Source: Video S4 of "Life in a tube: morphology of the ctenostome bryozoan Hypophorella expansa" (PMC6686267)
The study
The authors re-examine the anatomy of Hypophorella expansa, a colonial bryozoan that lives between the layers of parchment-like tubes made by polychaete worms. They combine observation of live colonies with confocal microscopy of fixed, stained ones. The material came from tubes of Chaetopterus sp. dredged at 30 m depth at Rovinj, Croatia.

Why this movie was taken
It is one of four live recordings and is captioned as an overview of extended lophophores. A lophophore is the ring of ciliated tentacles that a feeding individual (autozooid) uses to gather food; it can be protruded or retracted. The movie is a single colour view of untreated, live material; no fluorescent marker is mentioned and the colours are not label signals. The live-imaging microscope, magnification, frame interval and playback speed are not given, and no scale bar or clock is visible in the first and last frames. The dark spots and brown patches are not labelled. Many of the file's frames are repeats.

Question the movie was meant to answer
What do the lophophores of a living colony look like in the worm tube, and what, if anything, do they do over time?

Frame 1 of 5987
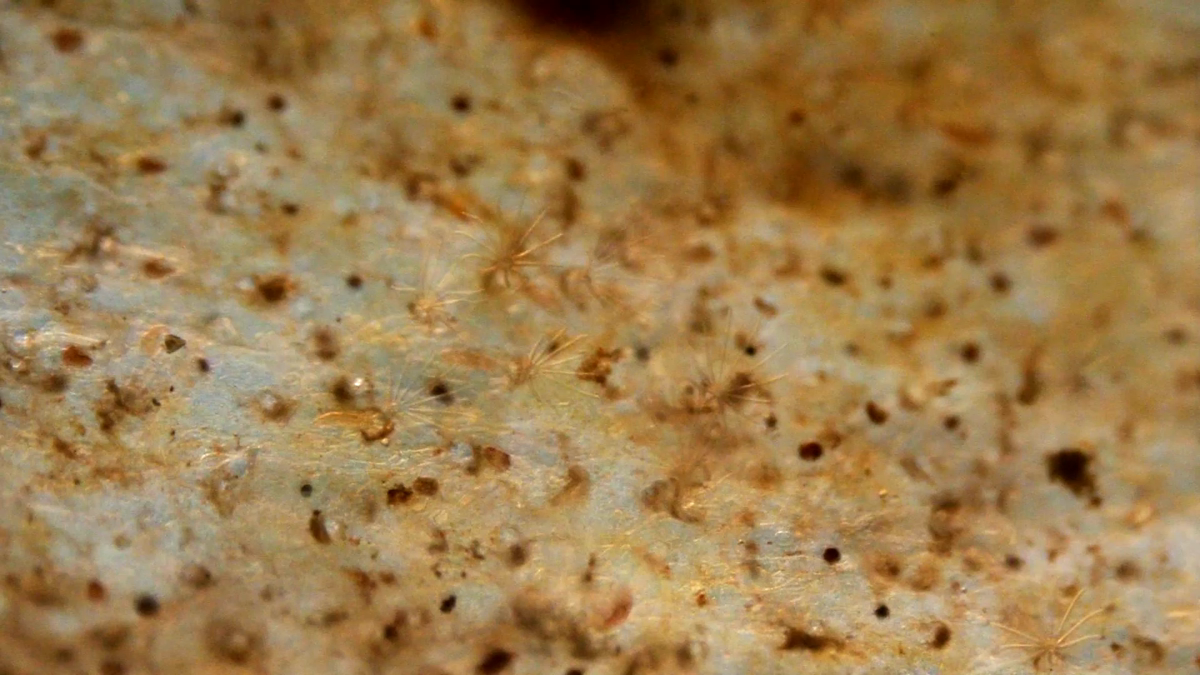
The colony is feeding, or at least ready to feed: about six autozooids hold their lophophores out from the worm-tube wall, most of them clustered together and one well apart. Each shows as a spray of fine, pale tentacles spreading from a common centre, where the mouth lies in bryozoans. The zooid bodies and the stolons linking them cannot be traced, as expected for a colony living between the tube's parchment layers, so only the feeding organs are readily visible.

In other bryozoans, muscles squeeze the body wall, and the rising body-fluid pressure everts the tentacle sheath and pushes the lophophore out. Cilia along the tentacles then draw water into the crown and out between the tentacles, while food particles are directed to the mouth. A retractor muscle can pull the whole crown in within a fraction of a second. Living in the tube probably gives the zooids shelter and access to water the worm pumps.

The recording asks whether these crowns stay open, bend, sweep or withdraw, and whether neighbours act together. A still frame shows posture only; neither ciliary beating nor particle capture can be seen. The dark spots and brown patches could be debris, faecal material or zooid parts, so I don't count them as retracted individuals.

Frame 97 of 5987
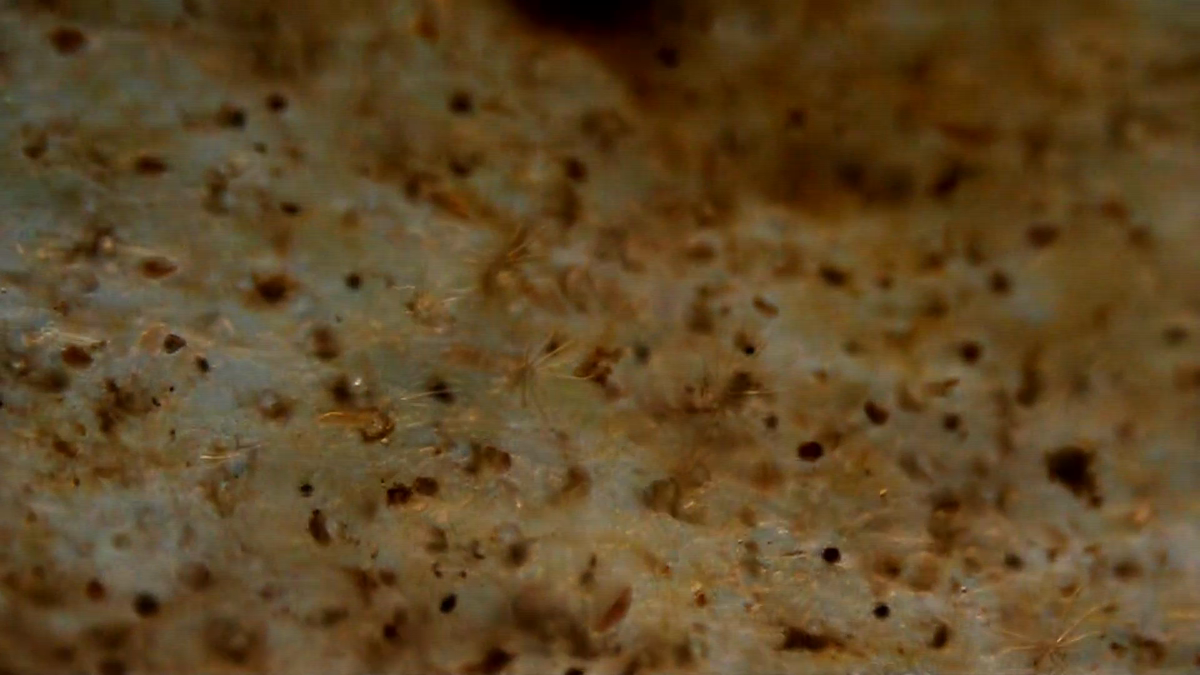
The autozooids keep their lophophores out over this interval, and no crown can be seen to withdraw. The crowns in the cluster and the isolated one still have their bases in the same places, and their clearest tentacles still spread outward. The whole scene darkens only at the end, tube wall included, so the fainter tentacles are a loss of light or an editing fade, not evidence of retraction. The crown at the edge of the cluster is now too faint to judge its full spread.

Holding a crown out probably means that body-fluid pressure is maintained while the retractor muscle stays relaxed. In other bryozoans, disturbance commonly triggers fast withdrawal, so this steadiness suggests that nothing strongly disturbed these zooids. It cannot show whether they were capturing food. The darkening is not a test of light sensitivity either, because we don't know whether the animals themselves experienced it.

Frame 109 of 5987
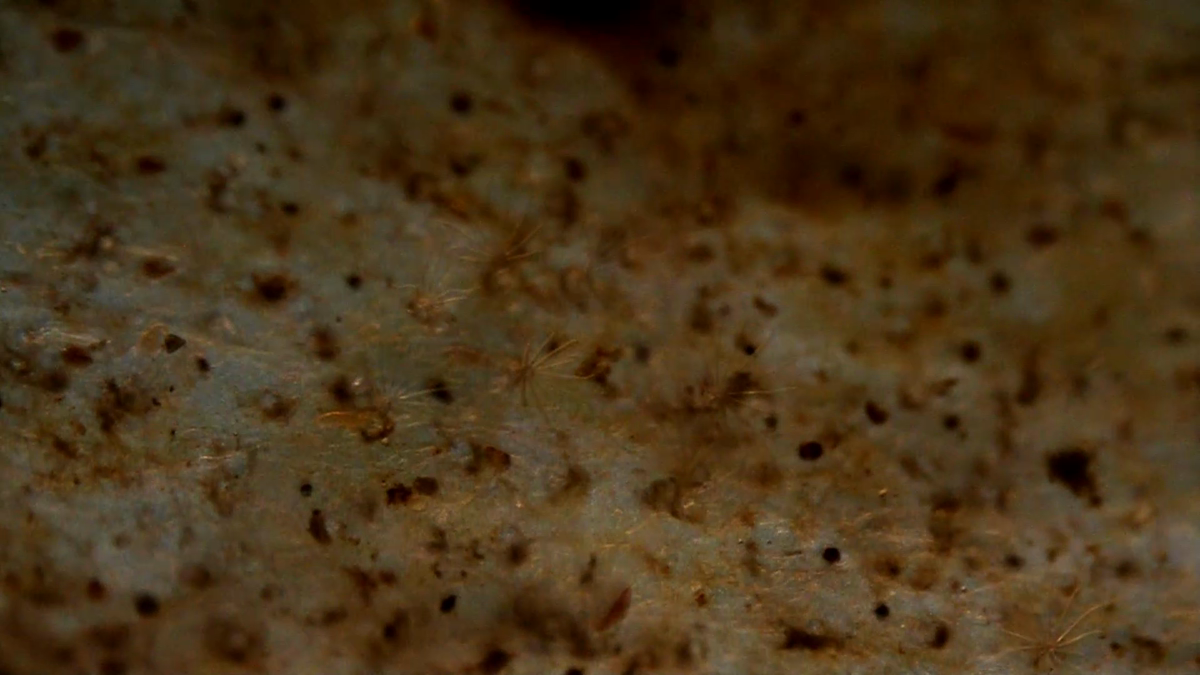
The autozooids still hold their lophophores out, with no withdrawal visible over this short interval. In the cluster, the central crown keeps its tentacles spread in a full fan around the same base, and the isolated zooid keeps its wide, slightly curved spread. Fine tentacles also show again on the crown at the cluster's edge, which was too faint to judge before. That zooid therefore most likely stayed extended; the finer detail probably comes from the image resolving better, not from tentacles growing or newly unfolding.

The scene goes on darkening evenly, tube wall included, while the crowns keep their posture, which strengthens the reading of a fade or loss of light over a retraction. The zooids are probably still holding body-fluid pressure with their retractor muscles relaxed. Ciliary beating and particle capture remain unresolved, so this shows sustained extension, not feeding itself.

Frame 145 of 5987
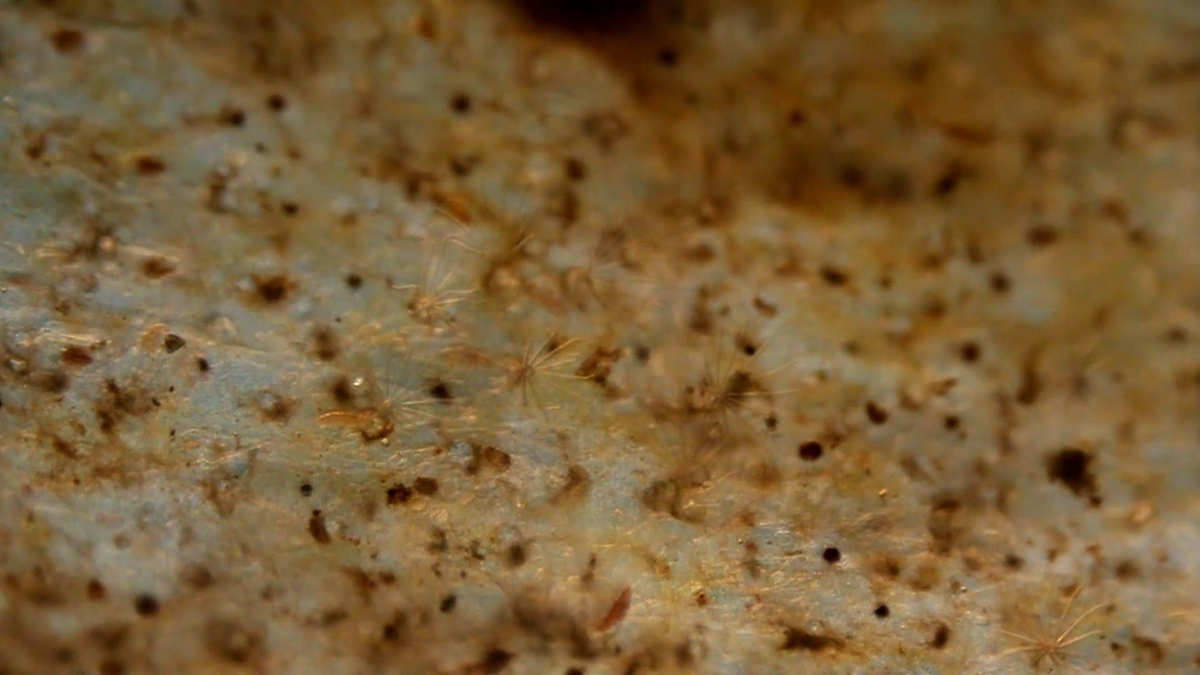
The autozooids keep their crowns out, and none visibly withdraws. As the light falls a little further and then returns, the central crown and the isolated zooid keep the same bases and much the same spread, and they can be followed even at the dimmest point. The zooid at the cluster's edge now shows a fuller fan around an unchanged centre. Its faint tentacles were most likely there throughout, since the tube wall brightens together with them; this is not a fresh eversion.

The return of light supports the earlier reading that the dimming came from illumination or an editing fade. If it was a fade, though, footage may be missing, so a withdrawal and re-extension between clips cannot be fully excluded.

The zooids are probably still holding their body-fluid pressure, with retractor muscles relaxed. No coordinated response among neighbours is seen, and feeding itself remains unresolved.

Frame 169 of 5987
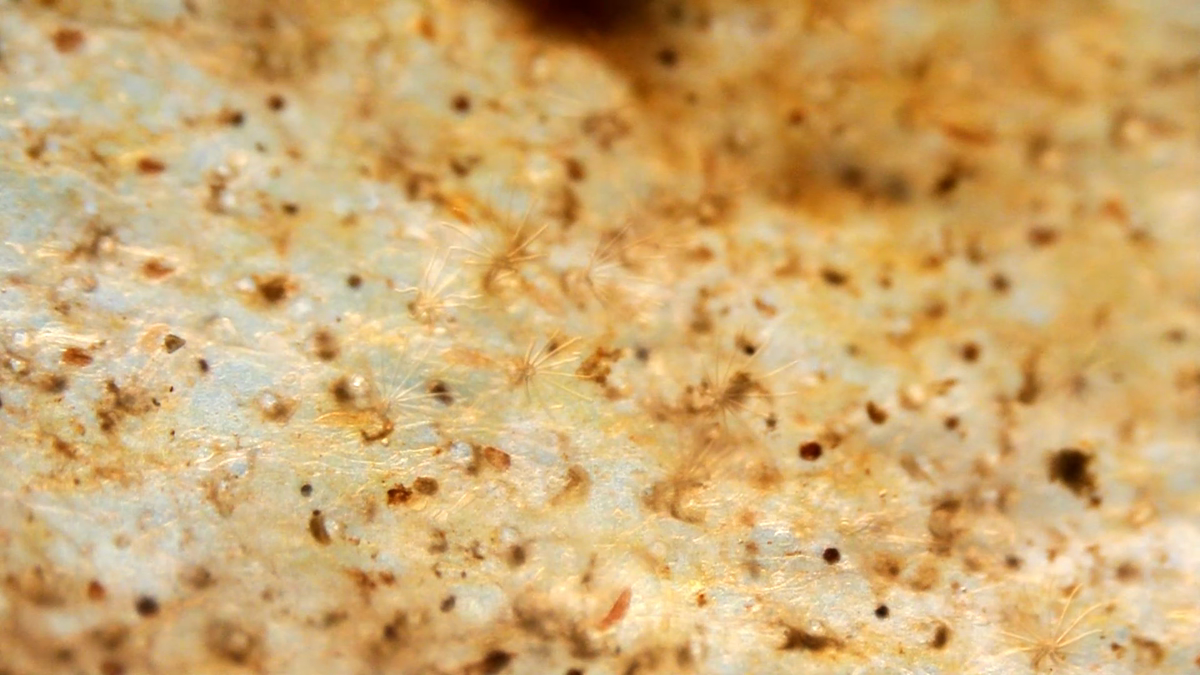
The autozooids keep feeding posture through the return of light, and none visibly withdraws. The central crown, the one at the cluster's edge and the isolated zooid hold the same bases and nearly the same tentacle spread, so their body-fluid pressure is probably still maintained against relaxed retractor muscles.

Two zooids on the far side of the cluster, nearest the darker part of the tube wall, now show much clearer fans. One was only a curved brown form with a few faint tentacles before. It may have opened or turned its crown slightly, but the wall brightens and sharpens with it, so better visibility is the safer explanation. With these two resolved, I count at least seven extended crowns, slightly more than my first estimate of about six. A blurred, brush-like form beside the edge crown could be another zooid out of focus.

Close neighbours' crowns stay out side by side, with no coordinated response. Ciliary beating and particle capture remain unresolved.

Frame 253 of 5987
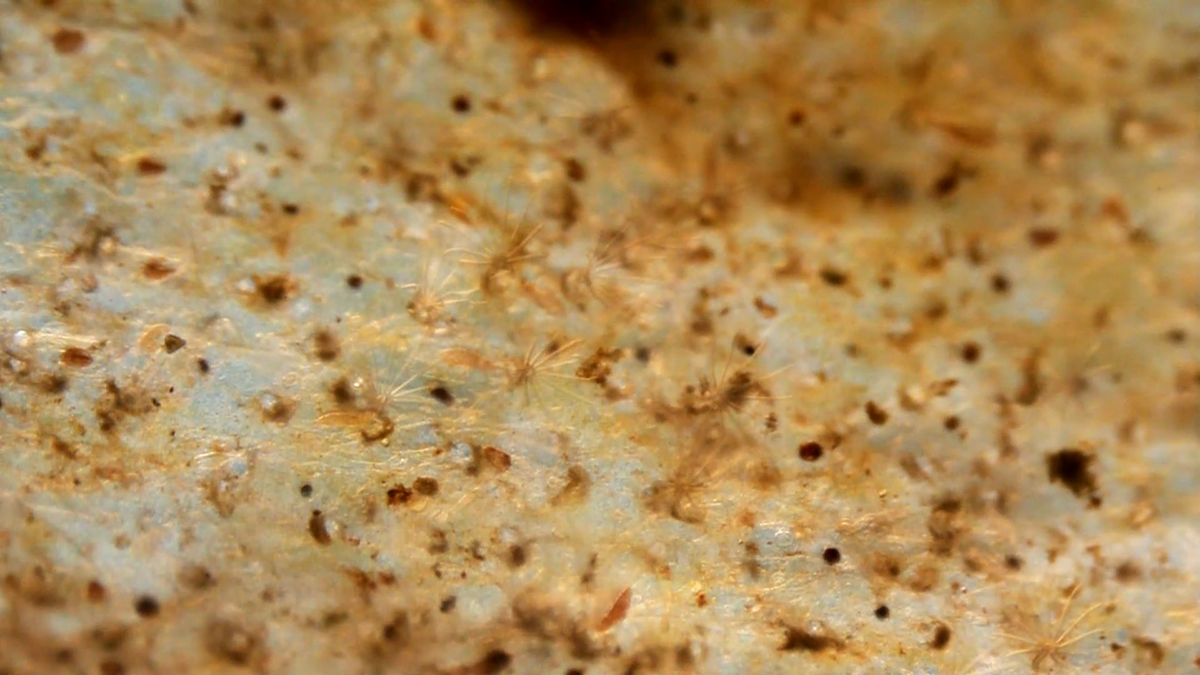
The autozooids keep their lophophores out, and I see no withdrawal, sweep or re-eversion in any of them. The central crown, the edge crown, the two zooids on the far side of the cluster and the isolated zooid all hold the same bases and nearly the same fans. The zooid on the near side of the cluster, beside the curved brown patch, shows a few tentacles more crisply. They may have flexed slightly, but the tube wall behind them darkens over the same interval, so better contrast is at least as likely.

The scene dims a second time with the crowns unmoved, which again points to lighting or editing rather than behaviour. Each zooid is probably still keeping its body-fluid pressure up with its retractor muscle relaxed. In other bryozoans, extended crowns can stay almost still while cilia do the pumping, so stillness doesn't argue against feeding; beating and particle capture remain unresolved.

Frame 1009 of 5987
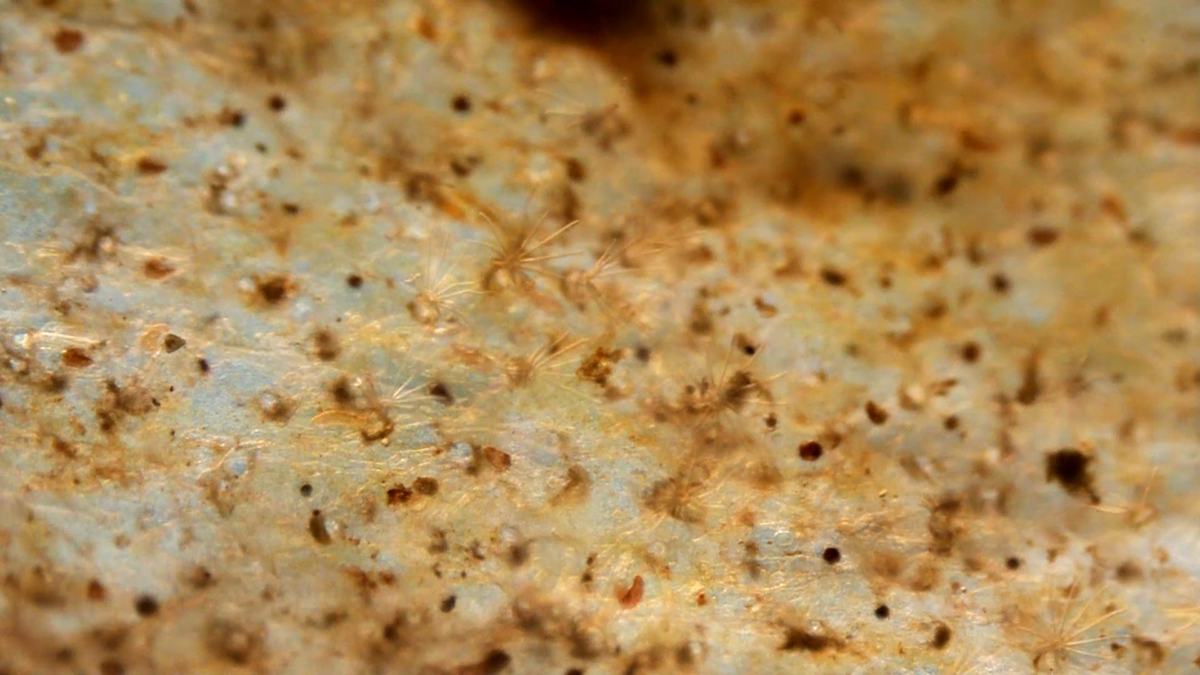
The autozooids keep most crowns out but now change their posture one by one, the first clear movement in the recording. The central zooid holds its wide fan for most of the interval, then shows fewer of its shaded lower tentacles while the rest stay swept to one side, a modest tilt on an unmoved base. One far-side neighbour shows a longer, clearer spray, and the isolated zooid redirects its fan. Lighting is similar at both ends, so these are probably flexing by tentacle or lophophore-base muscles, with some effect of focus. The neighbours change differently, which argues against a shared alarm withdrawal.

Beside the large dark patch, another zooid's tentacles come into view and stay. The patch pales and darkens again, perhaps because it is an opening with something passing behind it.

Near the end, a spindle-shaped reddish body that had lain straight doubles up within about 20 frames, from about three times as long as wide to about one and a half, and pale strands appear beside it. It could be a small animal. More probably it is the gut of a zooid seen through the tube layer, folding as its polypide is pulled in, with the strands its packed tentacles: in ctenostomes the gut and lophophore form one polypide that retracts together [PMC5992719].

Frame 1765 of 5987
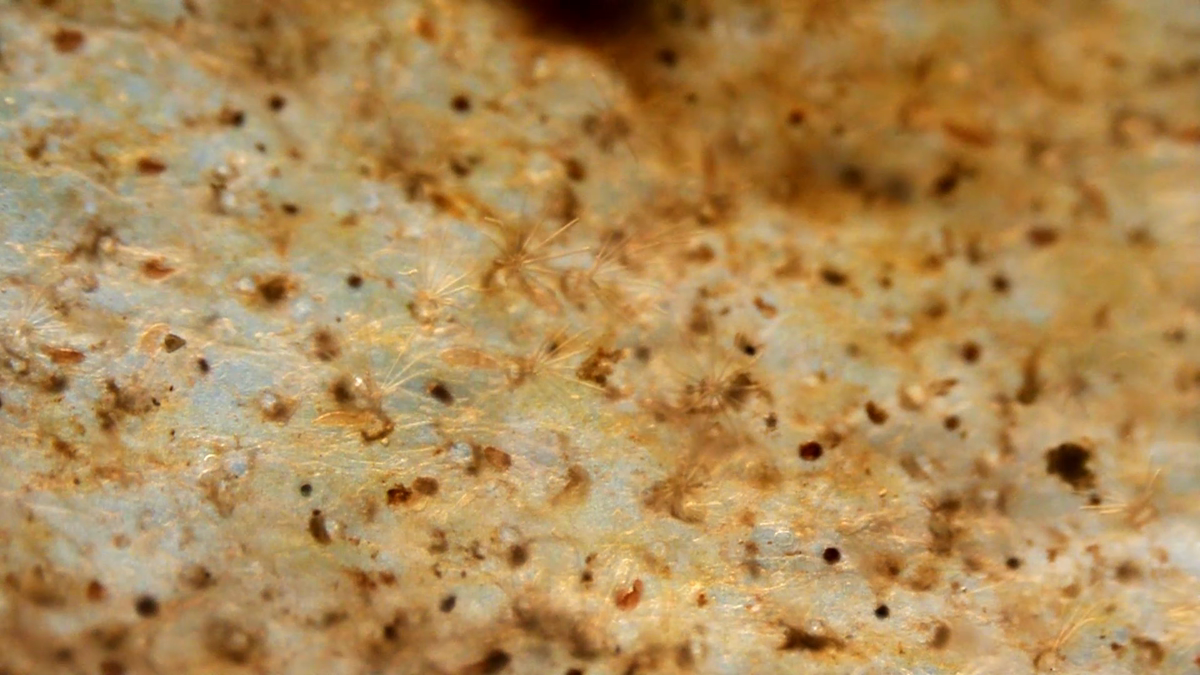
The autozooids keep repositioning their crowns independently. The central zooid reopens from its narrow, one-sided sweep to a broad fan, then narrows again late on, all on the same base, so the earlier narrowing was reversible and not the start of a withdrawal. The near-side zooid beside the curved brown patch opens from a few short tentacles to a longer, wider fan and keeps it, while the isolated zooid holds its fan for most of the interval, then shows only a few tentacles. A brown blur covers its crown just before, so it may have folded, partly withdrawn or been masked.

Muscles of the tentacles and lophophore base probably flex the crowns while body-fluid pressure keeps them out; in other bryozoans such movements help reject or redirect particles, though no capture is visible here. Tentacles beside the large dark patch persist and lengthen, supporting another extended zooid there. A faint fan at the far edge of the colony may be one more, newly out or newly in focus.

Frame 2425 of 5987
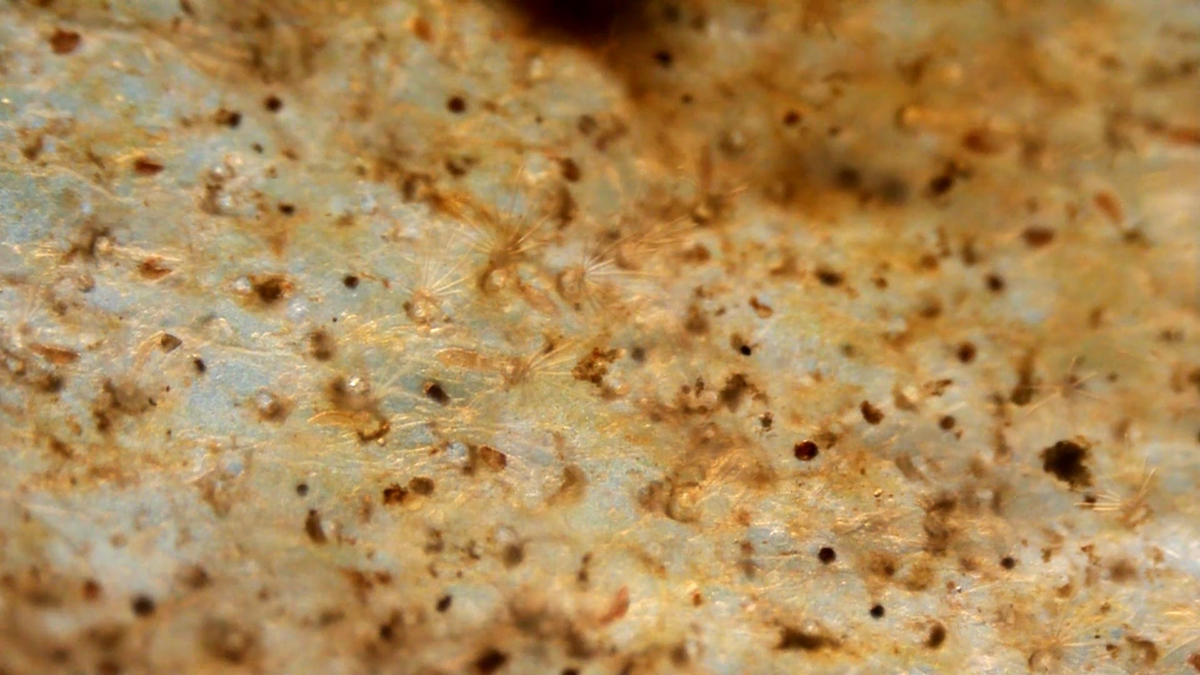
Three autozooids withdraw their lophophores one at a time, and one comes back out, the first complete cycle in the recording. The zooid between the brown clumps and the near edge loses its fan first, leaving a rounded, closed base. The isolated zooid regains a wide fan, then loses every tentacle within about 30 frames. Only its domed base is left for over 200 frames, until a brown column rises from it and opens into a new fan. The zooid by the brown clumps turns its full radial crown toward the viewer, then becomes an empty ring.

Debris and wall stay sharp, so these are not focus effects. Each zooid's retractor muscle has probably pulled its polypide in, and in the isolated zooid rising body-fluid pressure then pushed the tentacle sheath and closed tentacle bundle back out. The five crowns of the cluster stay out throughout, so undisturbed zooids withdraw and recover on their own rather than with the colony.

Near the dark patch, a few long tentacles appear late, probably from another zooid everting. The reddish spindle straightens again and the pale strands beside it fade, as expected if it is a zooid's gut unfolding while the polypide is protruded.

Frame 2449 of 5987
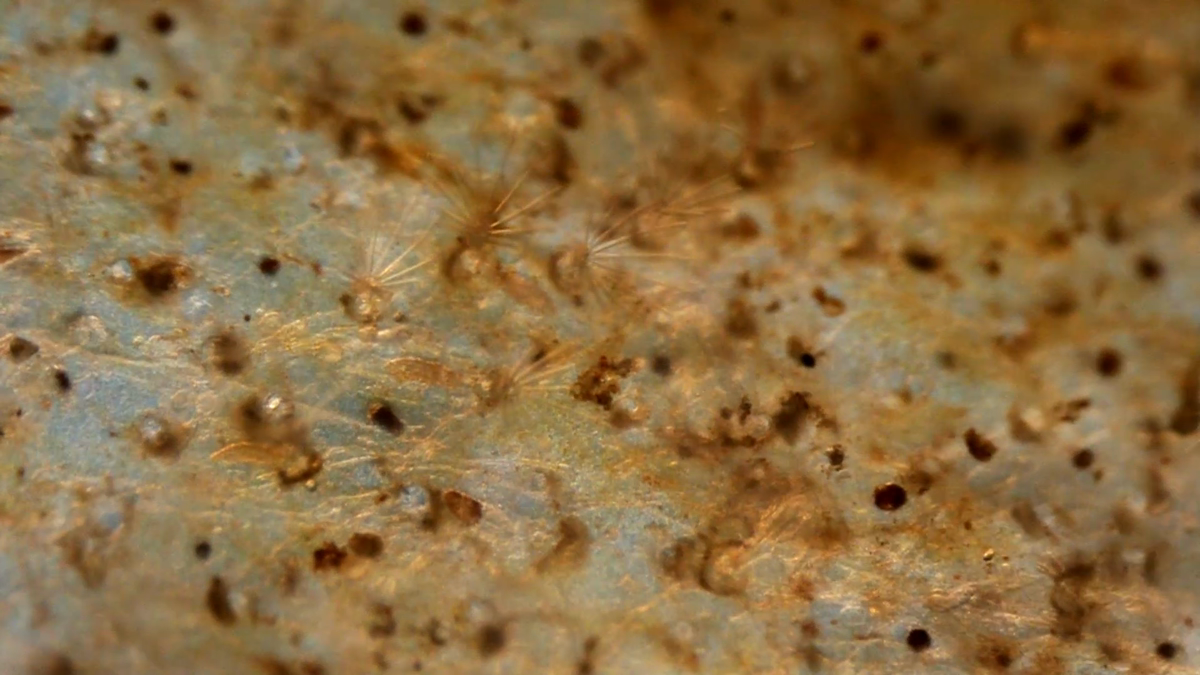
The autozooids in the cluster keep their lophophores out, and none visibly withdraws or re-everts. The view magnifies quickly here, so the tube wall, debris and crown bases all spread apart together. Neighbours moving apart is therefore not movement by the colony. The four clearest crowns keep their bases and the general direction of their fans, including the near-side zooid's one-sided spray beside the brown clump. Their tentacles look longer and crisper through magnification and focus, not growth or fresh unfolding. These zooids are probably still holding body-fluid pressure against relaxed retractor muscles.

The zooids around the ragged dark clump leave the view as it narrows, so their loss must not be counted as retraction. No radiating fan has returned by the brown clumps where one was lost earlier. This fits a zooid still withdrawn, but a crown turned away or out of focus remains possible. Ciliary beating and particle capture stay unresolved.

